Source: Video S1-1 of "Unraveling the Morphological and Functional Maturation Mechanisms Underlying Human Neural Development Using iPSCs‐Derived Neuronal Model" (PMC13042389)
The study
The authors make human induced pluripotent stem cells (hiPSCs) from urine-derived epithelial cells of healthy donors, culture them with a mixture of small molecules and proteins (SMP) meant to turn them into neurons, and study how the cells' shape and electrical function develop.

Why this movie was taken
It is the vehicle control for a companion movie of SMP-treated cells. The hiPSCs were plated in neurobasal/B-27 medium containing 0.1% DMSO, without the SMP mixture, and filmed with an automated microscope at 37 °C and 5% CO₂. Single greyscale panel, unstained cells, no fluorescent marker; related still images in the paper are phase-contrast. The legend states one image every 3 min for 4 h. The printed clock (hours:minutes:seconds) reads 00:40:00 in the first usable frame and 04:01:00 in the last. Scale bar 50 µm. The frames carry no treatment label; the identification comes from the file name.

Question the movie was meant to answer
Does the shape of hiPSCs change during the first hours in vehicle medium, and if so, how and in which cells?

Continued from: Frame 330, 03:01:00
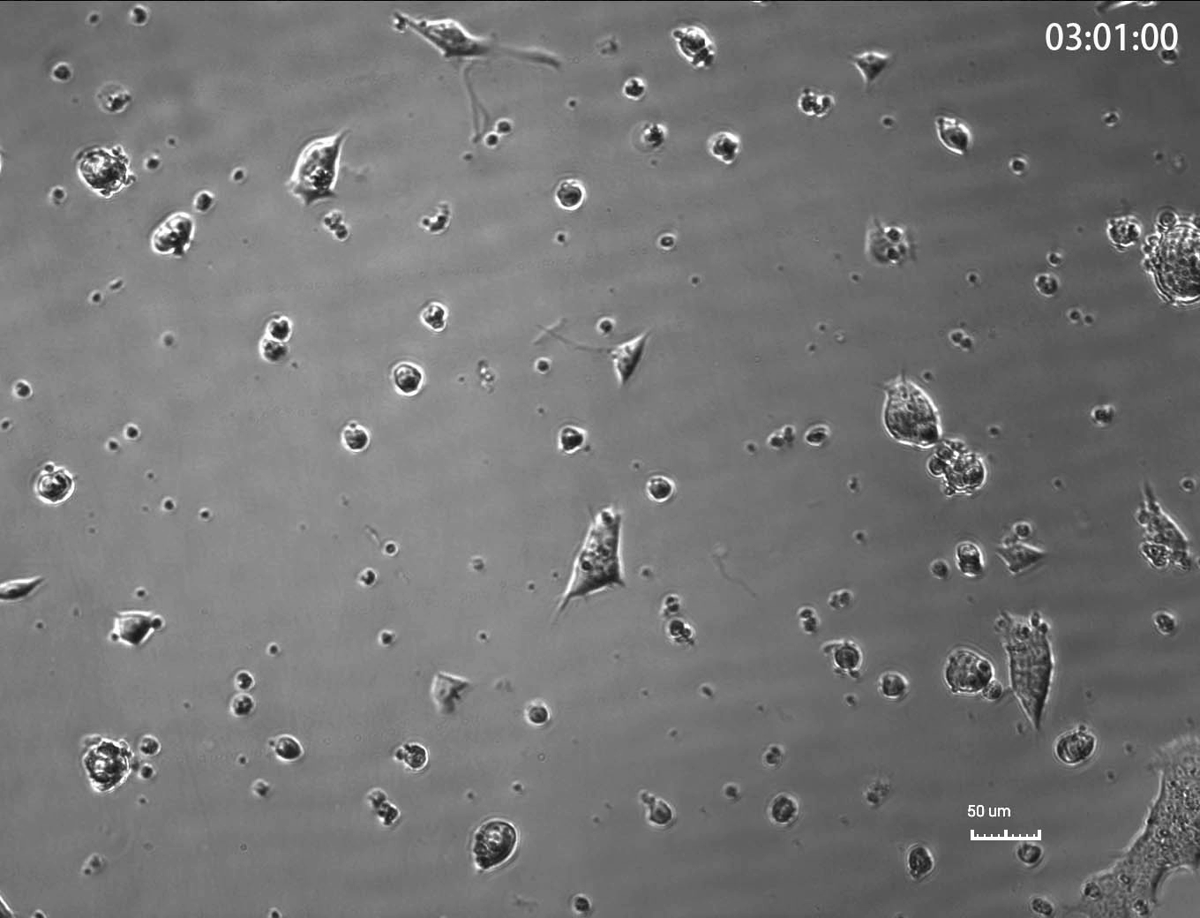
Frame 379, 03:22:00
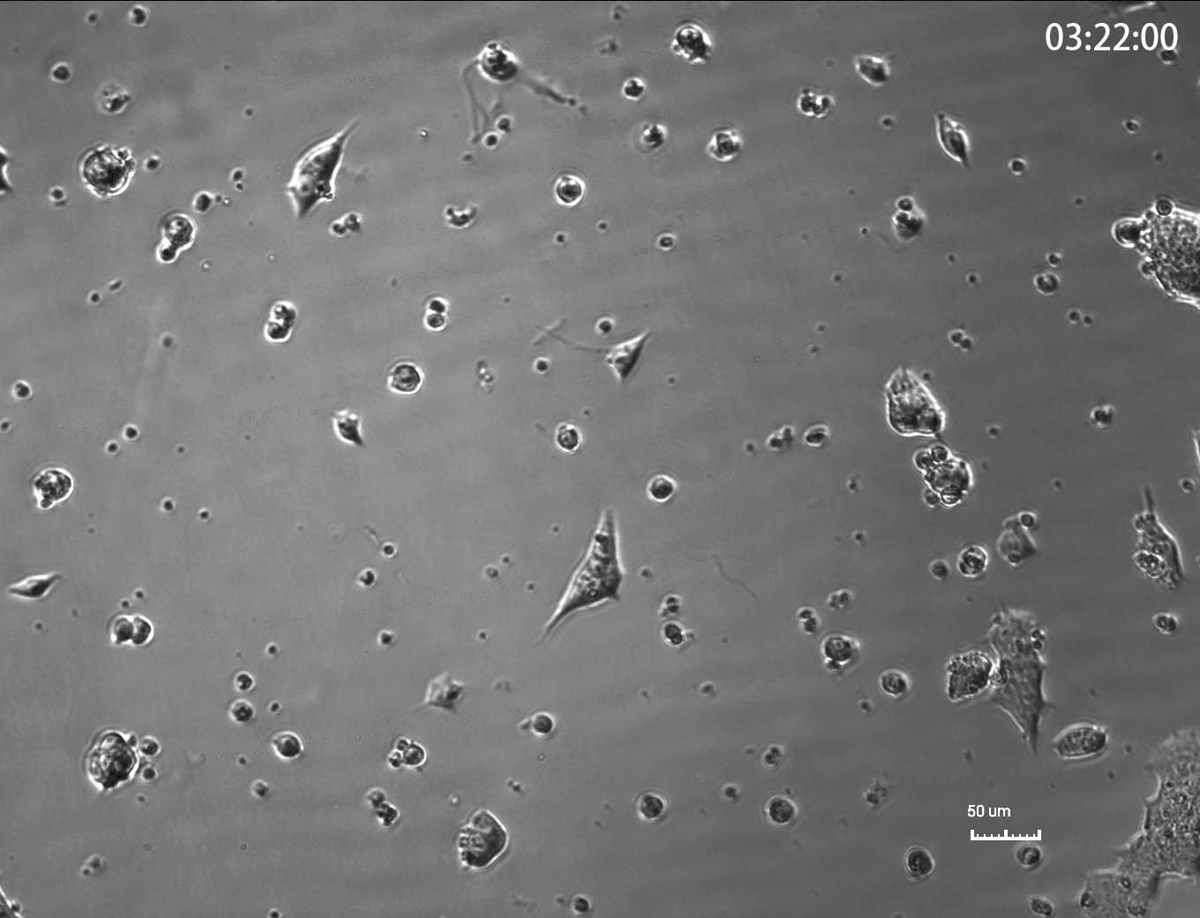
Long processes in this vehicle culture are still temporary and tied to movement. The top-edge spindle holds its two-ended form until about 03:07, then draws in its left end and shifts its body about 30 µm toward the other side, rounding up. The long process frays into a fan by 03:16 and is replaced by a thin, beaded strand at a new angle. A leading process followed by rear release and actomyosin contraction fits this and weakens any neurite reading.

Cells in groups keep their shape better. The central cluster stretches into a narrow triangle and keeps its basal foot. Toward the lower right, a rounded cluster turns angular against its flat neighbour, and a round, blebbing cell touches the right-edge colony from about 03:10 and stays attached, as cadherin contact would allow.

The crawling cell toward the upper right flattens into a triangle, moves about 30 µm by 03:13, then compacts. The lower-left former star behaves like a dividing cell: a smooth ball from about 03:04 to 03:19, then two equal lobes with a cleft by 03:22. Mitotic rounding and cleavage fit best, though chromosomes are not visible. The small blebbing cell left of centre also resolves into two equal, touching bodies by 03:16, probably a second division.

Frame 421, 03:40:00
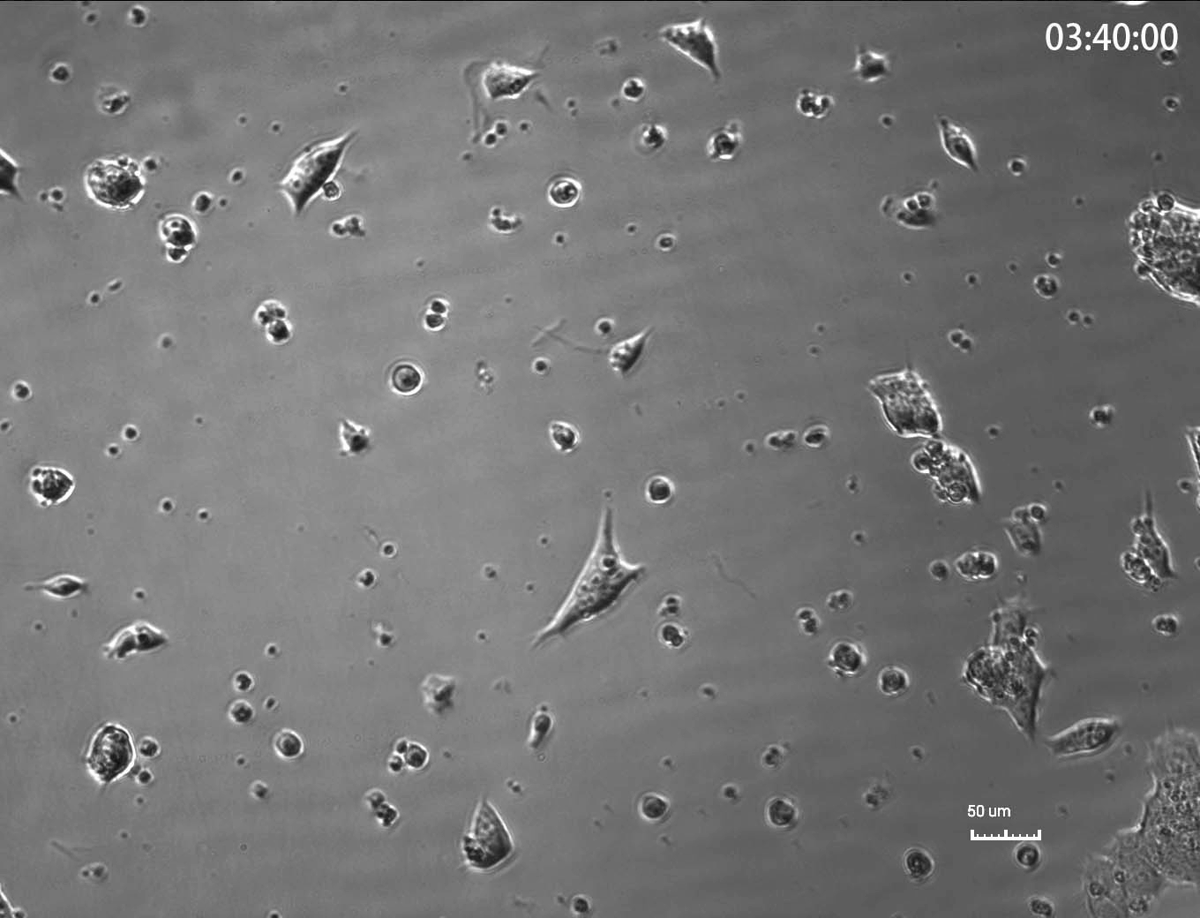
Renewed spreading now dominates, so many of the cells that rounded up kept the ability to re-anchor. The top-edge cell loses most of its right-hand strand by about 03:28 as its body moves on, then flattens into an angular shape; the strand was probably reeled in. Its knobbly neighbour spreads into a smooth triangle over the same interval, favouring reversible blebbing over death. The lower-left two-lobed body keeps its cleft until 03:31, then both lobes flatten side by side and by 03:40 form a pointed crescent. Two daughters re-spreading together fits well, although no boundary remains visible between them. The pair of small bodies left of centre stays two, as daughters of a completed division would.

Groups spread together. The central cluster extends a third corner, and the egg-shaped body right of centre squares off while its lower partner elongates. At lower right, the rounded cluster merges in outline with its flat neighbour, and the round cell touching the right-edge colony is taken into its margin by 03:40, both supporting cadherin contact.

A rounded cell above the lower-right group becomes two-lobed late; division, blebbing or attachment of a second body are all possible. The central streak still does not lengthen, so this spreading is not neurite growth.

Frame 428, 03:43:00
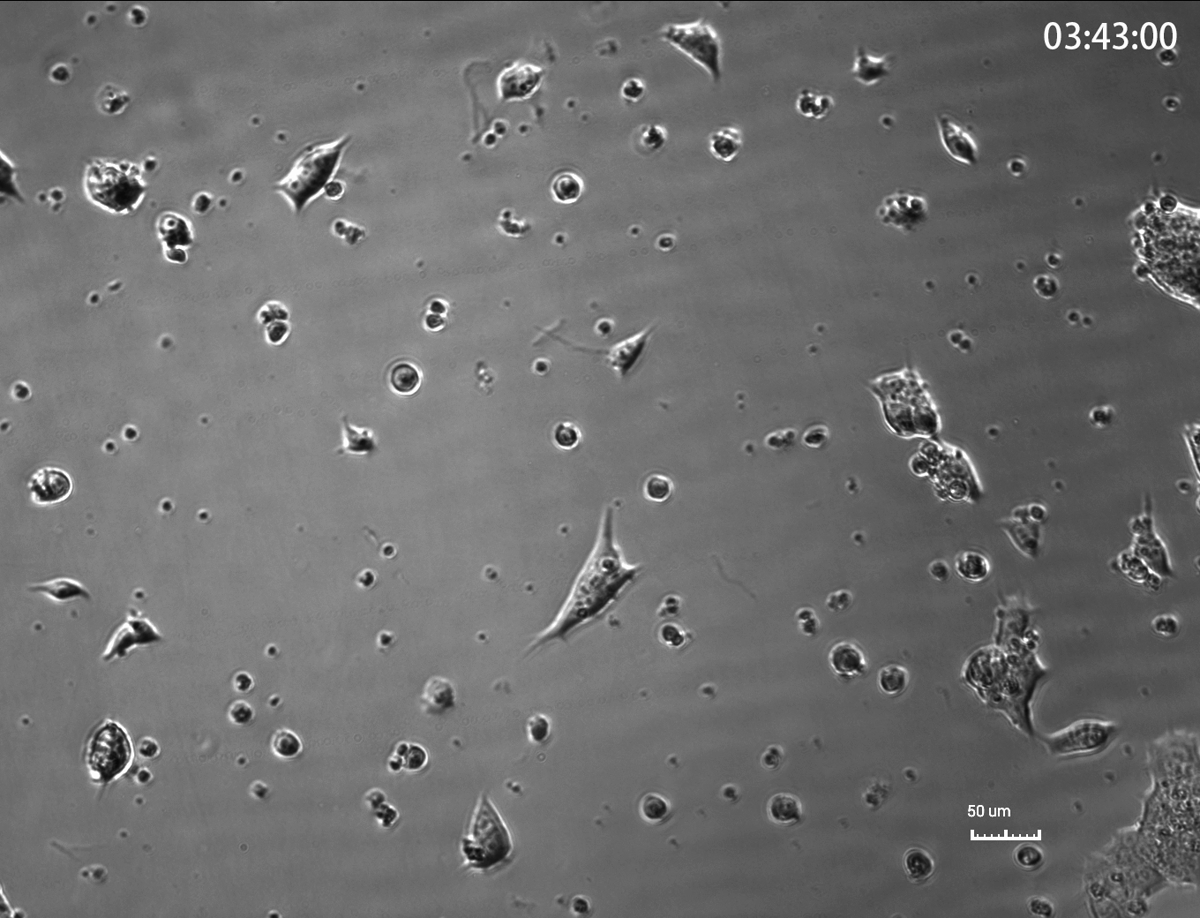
Anchored and weakly held cells diverge again within three minutes, so the renewed spreading is not a steady, culture-wide trend. The top-edge cell gives up its newly angular shape and becomes lemon-shaped, and its flat, irregular counterpart at upper right gathers into a knobbly mass. Adhesion loss followed by cortical contraction, with blebbing in the second, fits best. A pointed single cell above the central cluster also rounds up.

Cells with firmer grip sharpen instead. The small cell left of centre draws its edges concave between clearer points, the lower-left crescent bends into a narrower, sharper tip, and a flat cell right of centre becomes triangular, probably as actomyosin pulls between adhesions.

At lower right, the merged group's pointed foot now meets the neighbouring spindle cell; cadherin could stabilise this contact if it lasts. The two-lobed body above that group is a single round one again, which argues against completed division and favours blebbing or rolling. The central streak does not lengthen.

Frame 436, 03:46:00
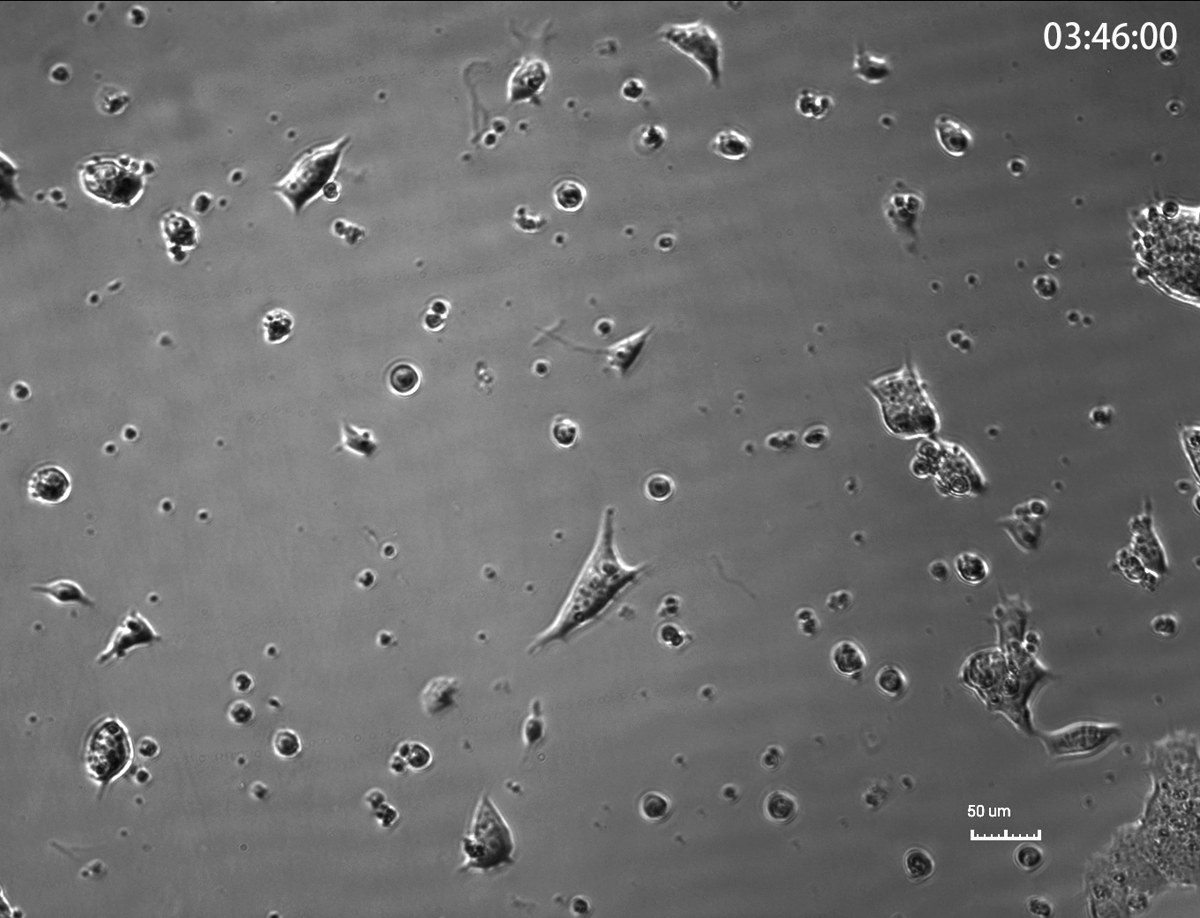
Individual cells are still switching between spreading and contraction within one three-minute step, while groups hold steady. Below the central cluster, a small oval cell becomes a spindle with a thin process at each end, the upper one tipped by a bead. This could be rapid actin-driven protrusion, or retraction fibres exposed as the body narrows, and it is too sudden to call neurite growth. The knobbly mass at upper right draws into a teardrop with a faint tapering foot, suggesting some anchorage remained and favouring reversible blebbing. The top-edge cell tilts and shows faint strands above it, probably attachments under tension.

Other cells give up shape: the spindle at upper right becomes a plump oval, and its star-shaped neighbour loses points. On the left, rounded cells gain knobs at their rims, fitting blebbing, and a two-lobed body compacts into one granular mass, by overlap or contraction.

The central cluster keeps its corners, and the lower-right foot still touches the spindle cell, so that contact has lasted another step. The central streak does not lengthen.

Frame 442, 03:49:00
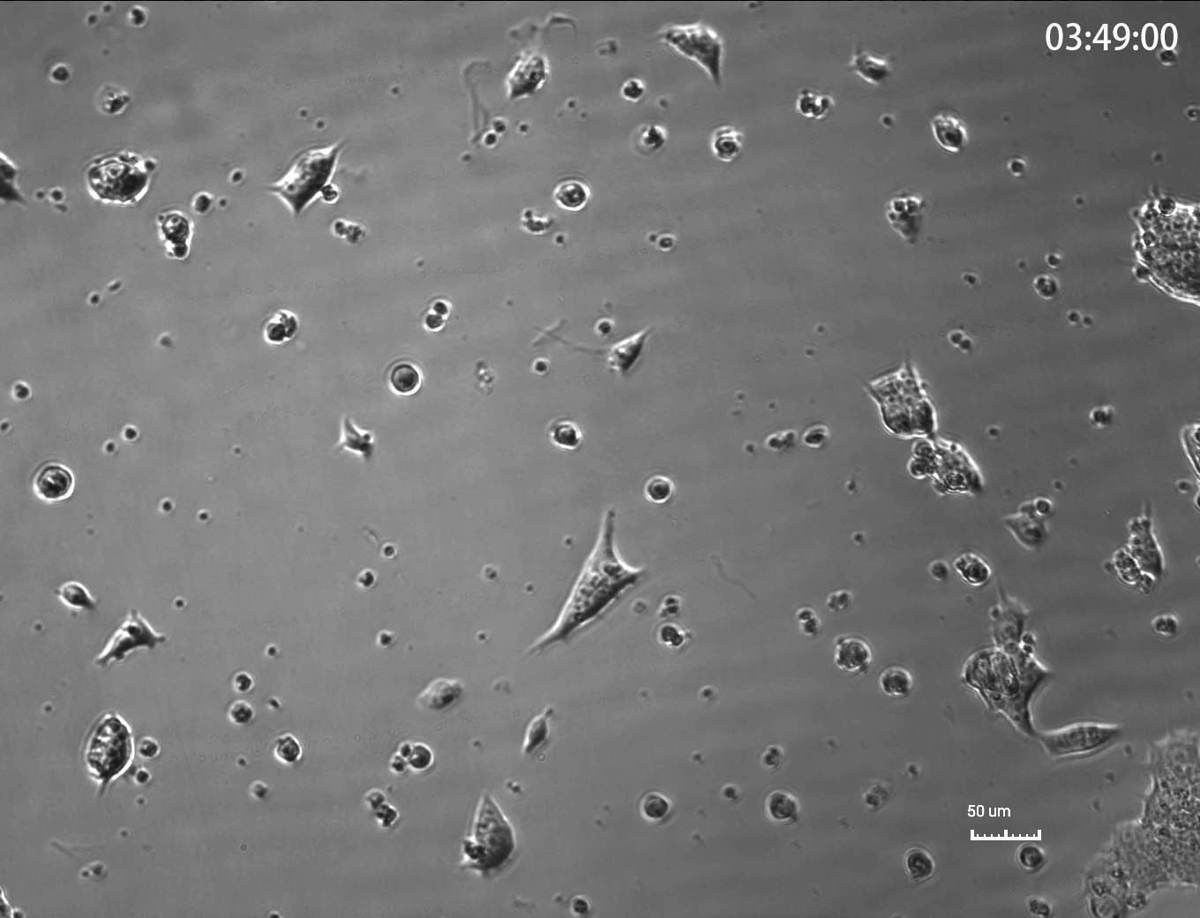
Fine processes on single cells are being withdrawn almost as fast as they appear, while rounded cells continue to change their surfaces. At lower left, the small spindle loses its roughly 15 µm outer process and its body shifts toward the remaining point, probably because one adhesion released and actomyosin pulled the cell toward the other. The spindle below the central cluster shortens its upper process to a beaded tip and tilts, but its body now tapers toward both ends, so it has kept some anchorage. The teardrop at upper right gives up its faint foot.

Among rounded cells, the knobbly one at far left becomes smooth, favouring bleb retraction over progressive death. The dumbbell shows its two halves again after looking like one mass at 03:46; since these bodies met by drift, they are turning over one another, not dividing. The small angular cell left of centre sharpens its upper point, and a hazy body below the central cluster becomes pointed at both ends, probably gaining anchorage.

The central cluster and the lower-right foot contact hold for another step. The central streak does not lengthen.

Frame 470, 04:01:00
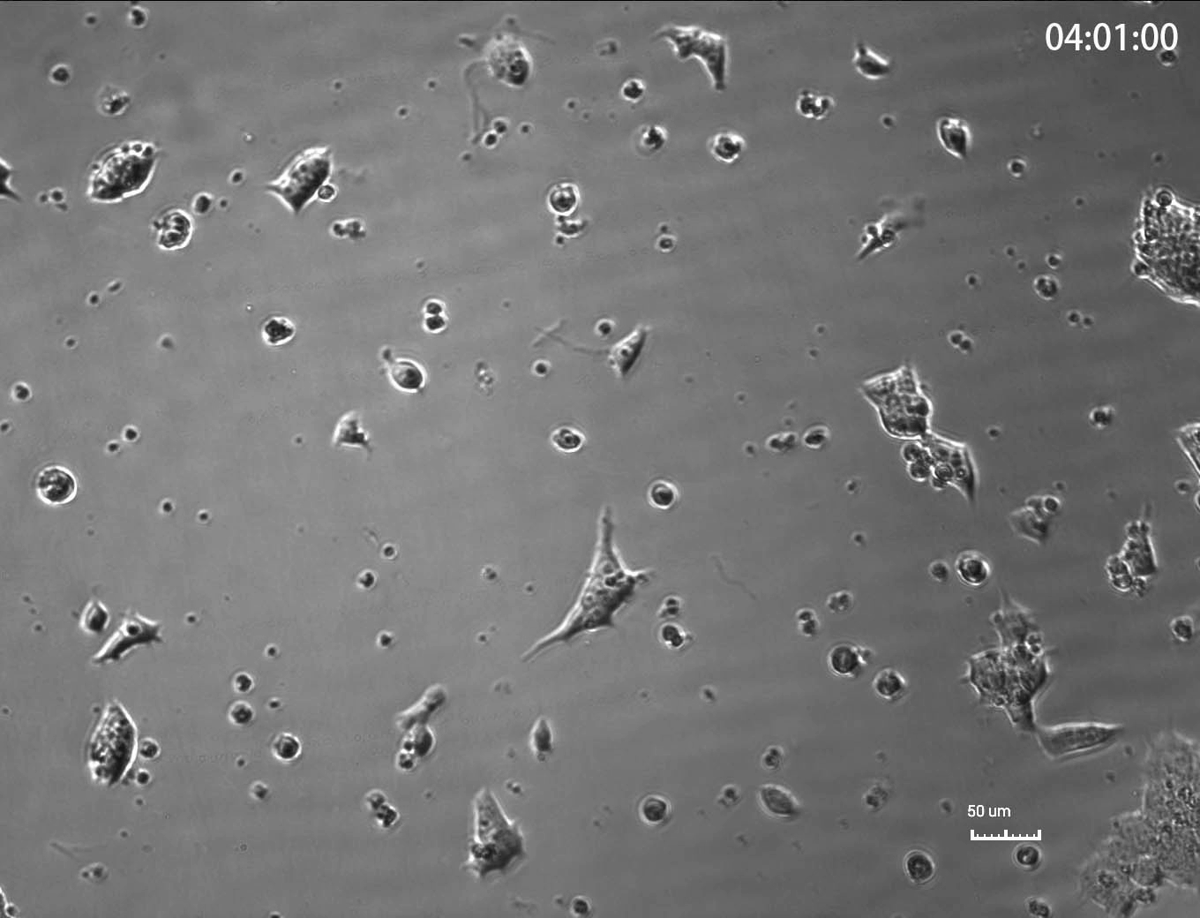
Spreading dominates this last interval, and it includes cells that had stayed round for hours. The smooth round cell left of centre holds its shape until 03:55, then becomes an oval with a small knob, perhaps a first protrusion or a bleb. Another rounded cell at lower right flattens into an oval from 03:52. The knobbly upper-right cell shifts about 20 µm and thins into a spiky spindle, supporting reversible blebbing over death; in freshly plated human embryonic stem cells, most cells bleb dynamically, then stop and attach [PMC6414319].

Groups flatten too: the lower-right group grows a ragged, many-cornered margin, while its foot contact has lasted 18 minutes, fitting cadherin support, and the corner colony ends as a broad, thin sheet. The central cluster keeps its feet and draws its sides more concave, as tension between anchors would. Below it, a hazy oval cell elongates and touches a rounded neighbour. The dumbbell compacts again, but the pair of small bodies left of centre has stayed two since 03:16, supporting a completed division.

The central streak never convincingly lengthened. In vehicle, shape therefore changes widely; single cells mostly reverse their changes while groups keep spreading, so spindles or transient processes alone cannot establish SMP-induced neuronal differentiation.

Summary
Human iPSCs in vehicle medium resettle through two linked systems. Integrin adhesion and actin protrusion probably flatten cells, while actomyosin contraction rounds them up; cadherin junctions probably hold neighbours together. At 00:40 most cells are round or knobbly, with a few already anchored and pointed. The right-edge spindle lengthens its leading process to about 40 µm by 01:01 and has lost it by 01:10. The top-edge cell sends a short process along an older strand from 00:52 and withdraws it by 01:22; by 01:31 an upper-left pair has joined. Single cells then cycle between forms: the lower-left star contracts by 01:46, re-spreads by 02:10, rounds into a ball by 03:04, shows a cleft by 03:22 and spreads again, most likely a division. At the top edge a process reaches about 50 µm by 03:01; it is gone by 03:22, after the body has moved toward that side. Groups keep shape better and grow: the corner colony joins a flat neighbour from 02:04 and becomes a broad sheet, a round cell is absorbed into the right-edge colony by 03:40, and the central cluster becomes a multi-footed star by 04:01. Many small cells and fragments remain round.

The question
Yes, shape changes, but unevenly. Multicellular groups and some single cells spread, elongate and grow points; many small round cells change little. The share of non-round bodies fluctuates between about 30% and 50% without a steady trend, while the area covered by the larger bodies rises by about a third between 02:10 and 04:01. Single-cell shapes often reverse (01:07 to 01:10 and 03:01 to 03:22), and no process looks convincingly like a growing neurite. This fits the published legend, which says most vehicle cells show no process-bearing change.

The movie answers the descriptive question clearly for this field, but the wider question only partly. The first 40 minutes are missing, there is one field, and no marker reports identity or viability. In the companion SMP movie many cells carry long processes by 04:01, but that field is denser and already better attached at 00:49, so the two are not matched. Without a DMSO-free culture, nothing can be attributed to DMSO, and any SMP effect must exceed this baseline in persistence or frequency as well as shape.

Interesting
First, groups spread late and recruit neighbours. The corner sheet advances from about 02:04, and the upper-left, lower-left and bottom clusters are rounded or only slightly angular at 03:22 but tapered or pointed by 04:01. Junctions, shared matrix or better survival might help groups spread; the trend is clear, the cause is not. Test it by tracking area against cell number, with E-cadherin blockade and a ROCK inhibitor.

Second, the strand near the top edge was there before the cell's process followed it and is still there at 04:01. It may be a retraction fibre from earlier migration or a matrix strand; its persistence is certain, its identity a guess. Retraction fibres can carry migrasomes [PMC9786993], so a membrane dye with tetraspanin-4 and integrin labelling would help, and repeated encounters would show whether it guides protrusions.

Third, rounding and blebbing have several outcomes. The knobbly upper-right cell flattens, crawls and ends as a spindle, while two rounded cells split into paired lobes or bodies and probably divided. Dynamic and apoptotic blebbing are distinct in human embryonic stem cells [PMC6414319]. Live caspase-3/7 and chromatin reporters, with myosin inhibition, could separate reversible blebbing, division and death.

